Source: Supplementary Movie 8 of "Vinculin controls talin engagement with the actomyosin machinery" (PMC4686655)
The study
The authors put mutant forms of talin, a protein linking integrins to actin, into mouse kidney collecting-duct cells lacking talin1 and talin2, and test what different parts of talin do at focal adhesions.

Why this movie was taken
It compares two constructs by fluorescence loss after photoactivation (FLAP) in living cells on fibronectin-coated glass. Left: talin lacking rod domains R2 and R3 (TalinΔR2R3). Right: the same deletion plus point mutations designed to reduce actin binding at the central site ABS2 (TalinΔR2R3ABS2mut). Talin carries photoactivatable GFP (grey), switched on in chosen regions by a 405-nm laser pulse; loss of signal from an adhesion reports activated talin leaving. The coloured inset at the upper right of each panel is a fluorescence intensity plot; its colour scale is not given. Spinning disk confocal. Opening frame labelled "Pre-activated"; after activation, one image every 10 s for 5 min, the printed clock (min:s) ending at 05:00. Scale bar 5 µm.

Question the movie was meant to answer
How does the photoactivated talin signal in adhesions change over time with each construct, and do the two differ?

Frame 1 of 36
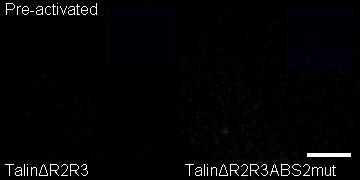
Talin holds the cell to fibronectin: its head binds and activates integrins at the membrane, while its long rod of helical bundles connects to actin directly and through vinculin. Actomyosin pulling through this chain stretches the rod. In other work, R3 is the first bundle to open under force, and R2R3 carries vinculin-binding sites and is thought to restrain the neighbouring actin-binding site ABS2. Removing R2R3 should therefore leave ABS2 freer to grip actin, and the added point mutations should weaken that grip. Because these cells have no talin1 or talin2 of their own, the constructs must do the linking. The experiment asks whether the ABS2–actin bond helps hold talin in an adhesion: activated molecules that unbind diffuse away and are replaced by dark ones, so signal loss reports exit, if bleaching is small.

At present the talin is essentially invisible, because its photoactivatable GFP has not yet been switched on. Neither cell shows an adhesion outline, so this frame cannot tell where talin sits or how much is bound. The faint, scattered speckle, slightly stronger in the ABS2 mutant cell, is probably background or a few spontaneously activated molecules; it says nothing about turnover, but sets the dark baseline for the pulse.

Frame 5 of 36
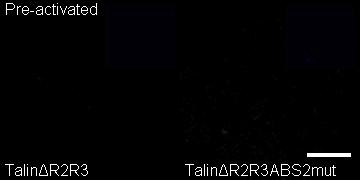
The talin in both cells remains dark: the clip is still labelled "Pre-activated", and no adhesion has appeared. Talin is presumably binding and leaving integrins and actin throughout, but exchange between unlit molecules cannot be seen.

Nothing biological changes here. These opening frames appear to be one pre-pulse exposure held on screen, and the thinning of the faint speckle in the ABS2 mutant cell is most simply the video encoding smoothing away fine grain, while the one brighter spot stays put. It should not be read as mutant talin leaving adhesions, nor as bleaching.

The clip therefore gives a single dark baseline rather than a time course, so it cannot show whether photoactivatable GFP switches on slowly by itself. It does show that almost no lit talin was present in either cell beforehand, so adhesion signal appearing afterwards can be credited mostly to talin activated by the 405-nm light.

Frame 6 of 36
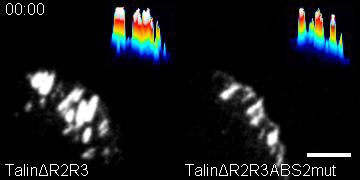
The 405-nm pulse has switched on the photoactivatable GFP, so talin already sitting in adhesions becomes visible in both cells at 00:00. The adhesions did not assemble at this moment; only their talin was unmasked. Both constructs concentrate in discrete plaques with little haze between them, so weakening ABS2 does not stop talin reaching adhesions. The head's grip on integrin, and probably the remaining rod contacts, are enough for that.

The TalinΔR2R3 adhesions are large, and several are elongated along a shared axis, as expected where actin bundles pull on them. The ABS2 mutant's adhesions look smaller and dimmer, strung along what is probably the cell edge. Weaker actin linkage could limit their growth, but one cell each cannot exclude differences in expression, cell state, pulse strength or display contrast.

This is the starting population for measuring exit. The TalinΔR2R3 bars are broadly saturated, with flat-topped peaks in the plot. The cores of the mutant's compact plaque, elongated plaque and middle bars also touch the ceiling, over a much smaller area. Early loss can therefore be hidden in the brightest adhesions of either cell.

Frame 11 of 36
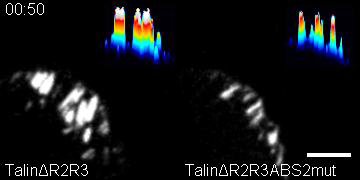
Talin is starting to leave adhesions in both cells, while much of the activated pool stays bound. The haze between adhesions thins early in both, probably unbound talin diffusing away. In the ABS2 mutant the adhesions then dim and narrow, so the middle group resolves into separate bars; their unsaturated margins lose about 25–35% by 00:50. The plaques hold their positions, which fits molecules exchanging within persisting adhesions better than disassembly.

The large TalinΔR2R3 bars barely change in their saturated cores. Their margins, which are below the ceiling, lose only about 10–15% in most, so the slower start is not just clipping and fits a freed ABS2 gripping actin. A dimmer adhesion toward the edge nevertheless fades by about a third, as fast as the mutant.

Faint plaques appear along the TalinΔR2R3 cell edge next to the biggest cluster, where almost nothing was lit at 00:00, and brighten within 10–50 s. Released talin has probably rebound in neighbouring unlit adhesions, though adhesion growth is possible. The mutant shows only weaker, flickering patches beyond its elongated plaque.

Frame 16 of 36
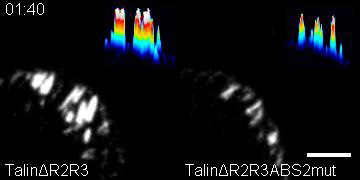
Talin keeps leaving adhesions in both cells, but gradually, and a substantial activated pool is still bound at 01:40. In the ABS2 mutant, the elongated plaque and middle bars dim further while staying in place, and their plot peaks shrink. The compact plaque beyond them seems to hold its signal, but its core is still near the display ceiling; its margins have fallen to about half, like its neighbours, so special retention is not shown. The remaining molecules are probably held by integrin and other rod contacts.

TalinΔR2R3 keeps its brightest adhesions near the ceiling, as a stronger ABS2–actin grip would predict. Yet several bright plaques in its middle group narrow, so this talin exits too, with some loss masked by saturation.

The plaques that emerged along the edge beside the biggest TalinΔR2R3 cluster are still brightening slightly, as expected if they keep capturing talin released nearby. Two small spots inward of that cluster behave oppositely: they were lit by the pulse itself and have been draining ever since.

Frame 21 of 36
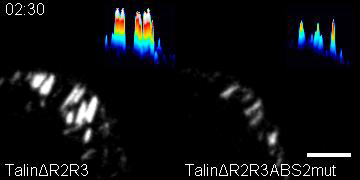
Talin continues to leave adhesions in both cells, and the mutant is draining faster. Over these 50 s the margins of the ABS2 mutant's elongated plaque, middle bars and compact plaque each lose about a quarter to 30% of what was left, without moving. The compact plaque, whose top has only now come off the ceiling, is falling in step with the others; its earlier steadiness was mostly clipping. The loss is gradual, as expected for individual molecules unbinding from integrin and remaining rod contacts.

The main TalinΔR2R3 adhesions still keep their bright cores, and their margins lose only about 5–20%. The bars separate more clearly and some plot peaks lose part of their clipped tops, so hidden loss is beginning to show. One dim adhesion near the edge fades much faster, roughly halving between about 01:40 and 02:10, into faint fragments. It may be disassembling, or may hold talin under less tension. Such uneven loss within one cell is hard to explain by bleaching alone, and shows that a freed ABS2 does not guarantee retention.

The plaques newly lit along the edge keep their signal while their bright neighbours drain, consistent with continued capture.

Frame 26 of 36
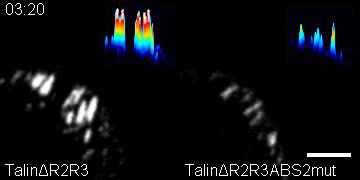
Talin keeps draining from adhesions that stay in place, and in the ABS2 mutant most of the activated pool has now gone. Its elongated plaque dims and its middle bars fade to a weak outline, with their plot peaks dropping well down the scale. The compact plaque is still the brightest because it started brightest; apart from a one-frame brightening at 03:20, it declines like the rest. With ABS2 weakened, integrin and the remaining rod contacts probably slow talin's exit without preventing it.

TalinΔR2R3 remains concentrated in its large bars, but the paired bars of the middle group turn greyer, the two bars of the biggest cluster separate further, and the clipped plot tops shrink. Below the ceiling, these bars now lose roughly 10–25% in 50 s, close to the mutant's 16–21%. What still separates the cells is mainly the larger fraction the mutant gave up earlier. The faint patches toward the edge weaken further, with one small side peak collapsing at about 03:00.

The plaques lit secondarily along the edge reach their brightest at about 03:10 before starting to fall, so capture there has probably stopped outweighing exit.

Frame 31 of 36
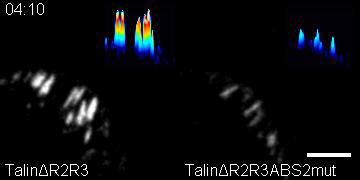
Talin leaves both cells' adhesions steadily, and neither shows an abrupt release. In the ABS2 mutant, the compact plaque now looks no brighter than its neighbours and its plot peak drops, but part of that drop is only the end of the brief brightening at 03:20. Its decline over the whole movie is close to a steady fractional loss, halving about every two minutes, so a change in tension need not be invoked. The elongated plaque and middle bars lose about a quarter of their remaining signal over the same 50 s and stay in place, so disassembly is not shown.

TalinΔR2R3 also leaves its large adhesions: the paired bars of the middle group turn clearly grey and their peak loses its clipped top, while the two bars of the biggest cluster show graded brightness inside. Their margins lose about a fifth to a third, as in the mutant. The longest bar stays near the ceiling, and the edge patches almost vanish. Much activated talin therefore remains after four minutes, chiefly because these adhesions started brighter and lost less early on. That is consistent with the freed ABS2 holding talin through actin, though unequal starting brightness still confounds the comparison.

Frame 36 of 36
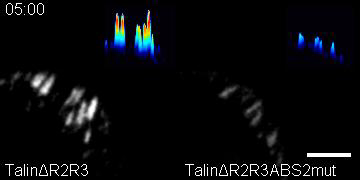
Talin is still leaving adhesions in both cells, but the pool that remains at 05:00 is larger in TalinΔR2R3. Most of its plot peaks are now below the ceiling, so exit is easier to judge: the twin peaks of the biggest cluster drop slightly and the paired bars of the middle group drop more, while the brightest long bar still looks near saturation. In the ABS2 mutant the elongated and compact plaques lose about a fifth, within the range of the TalinΔR2R3 bars, so this last interval no longer separates the constructs.

The cumulative difference does. In margins that were never saturated, the main TalinΔR2R3 adhesions keep about 30–40% of their starting signal and the mutant's about 15–25%, although the dim TalinΔR2R3 edge adhesions keep no more than the mutant's. Most of the gap opened in the first two and a half minutes. One reading is that ABS2–actin binding keeps a larger share of talin out of a fast-leaving pool, leaving similar residual pools; but background subtraction distorts dim adhesions, and one cell each gives no rate for a construct. The mutant's plaques keep their places and outlines, so integrin and other rod contacts probably still hold some talin.

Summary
Talin ties integrins to actin, and a molecule stays in an adhesion only while some of these contacts hold. Before activation both constructs were dark. At 00:00 the 405-nm pulse revealed talin already in discrete adhesions: large, aligned bars in the TalinΔR2R3 cell, and smaller, dimmer plaques, probably along the edge, in the ABS2-mutant cell. Activated talin then drained from both while most adhesions kept their positions, which fits molecular exchange better than wholesale disassembly. In the mutant, all the main plaques fell to below half by 02:30, outside their clipped cores, and to faint outlines by 05:00. The compact plaque looked longer-lived mainly because its core started at the display ceiling. The main TalinΔR2R3 bars lost less over the first two and a half minutes and kept a substantial pool at 05:00, although dim peripheral adhesions faded as fast as the mutant's. Plaques not lit by the pulse appeared along the TalinΔR2R3 edge and brightened until about 03:10. Removing R2R3 is thought to free ABS2; its grip on actin probably slows exit, while integrin and other rod contacts provide the remaining retention.

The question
Partly answered. Talin signal falls in both cells, and the ABS2 mutant loses a larger share. In parts never saturated, the main TalinΔR2R3 adhesions kept about 55–80% at 02:30 and 30–40% at 05:00, against about 35–45% and 15–25% in the mutant. The gap opens early; afterwards both fall at similar fractional rates, halving in roughly two to three minutes. This supports ABS2–actin binding stabilising talin, as the same group reports (PMC7039207). Bleaching is probably a small part: in a companion movie of the same study, talin held by constitutively active vinculin kept about 80% of its signal for 5 min. Cell-to-cell spread is the bigger worry: full-length talin kept about 39% at 05:00 in one companion movie and 17% in another, a gap as wide as the one seen here. Unsaturated, normalised curves from many cells are needed.

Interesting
1. The two cells differ mainly early and then converge. ABS2 may decide how much talin joins a tightly held pool, rather than how fast that pool lets go. Low confidence, because saturation, background subtraction and single cells all affect curve shape. Test: fit two-pool kinetics to unsaturated recordings of many adhesions.

2. Plaques along the TalinΔR2R3 edge, almost dark at 00:00, appear within 10–50 s and brighten until about 03:10 while neighbours drain; mutant patches in a similar place stay weak and fade. Released talin is probably captured by unlit adhesions, making net exit look slower. Moderately sure of the rise, less of the cause, since adhesion growth could contribute. Test: activate a single adhesion and follow its neighbours, with a constant second label marking all adhesions.

3. Retention varies within the TalinΔR2R3 cell: large bars outlast dim peripheral adhesions, even when judged outside saturated cores. Local tension, integrin density or adhesion age could set this. The mutant's adhesions are also smaller than most of these bars (about 1 µm² against 1.3–1.9 µm² for the large bars at the end), so adhesion size itself could explain part of the difference between constructs. Test: compare exit in paxillin-marked adhesions matched for size, alongside traction force.

